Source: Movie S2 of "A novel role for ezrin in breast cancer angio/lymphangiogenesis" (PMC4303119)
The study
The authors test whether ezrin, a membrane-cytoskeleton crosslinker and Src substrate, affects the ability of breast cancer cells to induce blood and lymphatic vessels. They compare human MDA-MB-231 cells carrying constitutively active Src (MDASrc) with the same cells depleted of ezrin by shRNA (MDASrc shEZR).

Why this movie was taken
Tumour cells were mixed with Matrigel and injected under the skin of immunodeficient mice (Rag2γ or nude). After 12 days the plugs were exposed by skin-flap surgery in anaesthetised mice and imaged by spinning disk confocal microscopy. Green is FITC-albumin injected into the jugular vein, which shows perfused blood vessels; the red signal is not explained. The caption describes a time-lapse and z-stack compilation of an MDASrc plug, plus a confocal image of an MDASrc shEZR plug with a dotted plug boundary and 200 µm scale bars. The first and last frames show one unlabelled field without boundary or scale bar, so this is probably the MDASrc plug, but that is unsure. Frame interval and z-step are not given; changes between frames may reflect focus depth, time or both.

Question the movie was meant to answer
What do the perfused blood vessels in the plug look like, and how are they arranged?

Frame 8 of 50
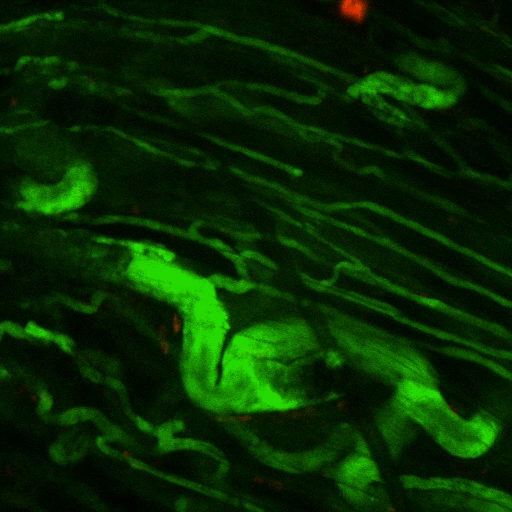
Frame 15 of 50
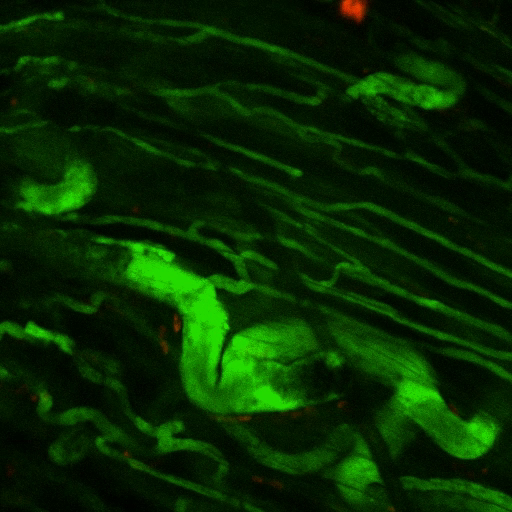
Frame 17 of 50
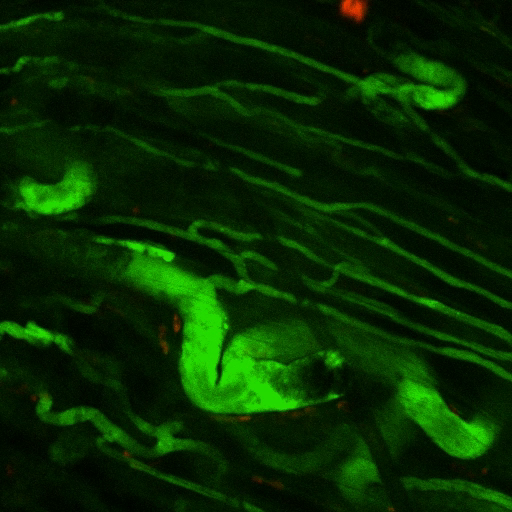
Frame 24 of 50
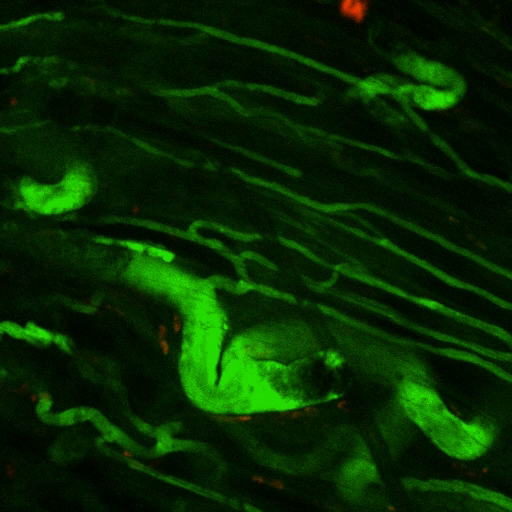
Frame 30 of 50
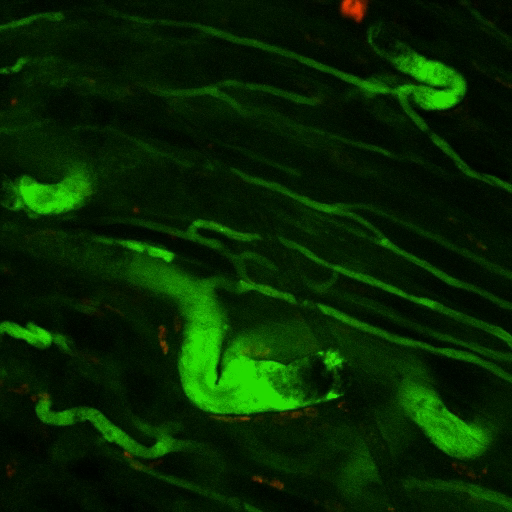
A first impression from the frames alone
A still honeycomb of albumin-excluding bodies lies beside shifting blood in the same apparent lumen. Seen: signal at the pouch neck and in the bend rearranges from frame to frame, while the pocket's mottling and its sloping border with the wedge persist and resolve into crowded dark spots outlined by albumin. Packed stationary red cells are the simplest reading. A clot is possible, and so is a plug of tumour cells or leukocytes inside the vessel, since any albumin-excluding cell would look dark. Without a scale bar in this field, spot size cannot separate these. The persistence of a sharp border beside moving signal is unexplained.

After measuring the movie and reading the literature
Still, packed cells in a tumour-plug vessel
In one dilated vessel of a mouse tumour-cell plug, a pocket of dark, probably blood cells keeps its pattern while blood beside it changes from frame to frame, so dye filling alone does not prove that the whole vessel is flowing.

Tests that are missing come first. Nothing in the movie labels red cells, leukocytes, tumour cells, platelets or fibrin, and frame interval and focus step are not given. What the dark bodies are, how long they stay and when they arose are therefore untested. The one identity test available, spot size, came out non-specific: the same detector finds about the same spacing in control tissue and in another part of the vessel.

What is seen concerns one vessel in one movie. Albumin labels plasma, so cells appear dark. In the far pocket of the bent vessel, dark spots rimmed by albumin are visible by about frame 8 and clear from frame 26. Of 15 spots in frames 26-30, all 15 are found again in the next five frames, 14 in the next block, then 9 and 7; 13-17% would match by chance. Beside them, the bend fluctuates about three times more than the rest of the field at equal brightness in early frames, while the pocket does not exceed it. The border shifts by 2-8 pixels through the file. Drift and clipping do not explain the pocket, though the bright wedge is clipped and cannot be called still.

Several results limit this. Only 6 of 15 spots run through all five blocks. Upper-left and lower-right vessels also fluctuate little, so a quiet signal is not unique to the pocket; it is the kept pattern of spots next to changing blood that carries the claim. A second spotted zone, upper right, fails: it fluctuates above reference in two of three windows.

The most likely reading is packed, stationary red cells, about 65%. They are the commonest dark body in blood, and the paper's histology shows vessels with red content (Fig 3A; Fig S3B). On this view the sharp border is the face of a still column with cell-poor plasma beside it, but that is inference. Clot and simple stasis cannot be separated. A cause in surgery, tumour or vessel shape is open. Leukocytes, tumour cells and tissue outside the lumen remain possible.

The other movie cannot test it. The passages read do not report it; the paper cites the movie for a functional network. Nearest in print, PMC11014502 shows static red cells clogging a clotted venule. PMC3996193 used still dark spots as a sign of red-cell thrombi and found poor agreement with histology. What remains is one further, unidentified instance, with a modest message: in this vessel, albumin filling does not prove flow throughout.

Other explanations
1. Leukocyte plug, 0.10. For: excludes albumin, can be static. Against: rarer in blood than red cells; the size test cannot exclude it.
2. Tissue, wall or endothelial surface outside the lumen, 0.12. For: z-step unknown, pocket sharpens with depth, control tissue gives the same spot spacing. Against: one smooth outline with the wedge, and albumin level about 110 against 25-34 in tissue.
3. Tumour cells in the lumen, 0.06. For: exclude albumin; human cells are in the plug. Against: MDA-MB-231 cells are about 15 µm or more (established knowledge), larger than the dark spots seem beside the thin vessels, but that size evidence is weak.
4. Artefact (clipping, drift, compression, shadow), 0.03. The honeycomb is not clipped (mean 69-112, 0% above 212) and drift is about 1 px. Shadow of the overlying dark fibre may explain part of the black zone, not the spots.
5. Something else, 0.04.
Gravity settling would be a form of stasis; stage orientation is not stated, so it is not tested.

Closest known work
Nearest: PMC11014502 (opened). Mouse spinal venule after photothrombosis; plasma dye in negative contrast and third-harmonic signal show static doughnut-shaped red cells clogging the lumen. Same: still dark cells against labelled plasma. Differs: induced clot, spinal cord, red cells identified. Left as new: only an uninduced, unidentified instance in one tumour-cell Matrigel plug, beside changing signal.
PMC3996193 (opened): rat cortex, suspected erythrocyte thrombi called by non-moving dark spots in dextran; surgery caused partial capillary thromboses. Same: optical criterion. Differs: brain capillaries. Fewer than 20% of animals showed agreement with histology, which counts against firm identification here.
PMC12855406 (opened): bacteria-induced thrombosis in tortuous tumour vessels; differs in trigger.
PMC8426228 (opened): xenograft vessel function; passages found do not describe static packed cells.
PMC10495839 and PMC8754422 (listings only): capillary stalling is an established topic.

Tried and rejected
Size as identification: the detector gives nearly the same spacing in control tissue (6.0 px) and upper pouch (6.7 px) as in the honeycomb (6.3 px) with the 1/6 filter, so my earlier use of spacing to exclude tumour cells and leukocytes is withdrawn. Second static case in the upper-right vessel: withdrawn, it fluctuates above reference in two of three windows; its texture correlation (0.96 at lag 1) had misled me. Fluctuation as a unique mark of the honeycomb: rejected, upper-left and lower-right vessels are also at or below reference in most windows. Pooled CV for the lower-right box (8-10%) conflicts with its low median fluctuation, so that box is mixed and was not used. First honeycomb box was misplaced. The wedge and late neck are clipped. A capillary gap as red-cell ruler stayed fixed and looks like a shadow. Honeycomb autocorrelation gave no clear ring.

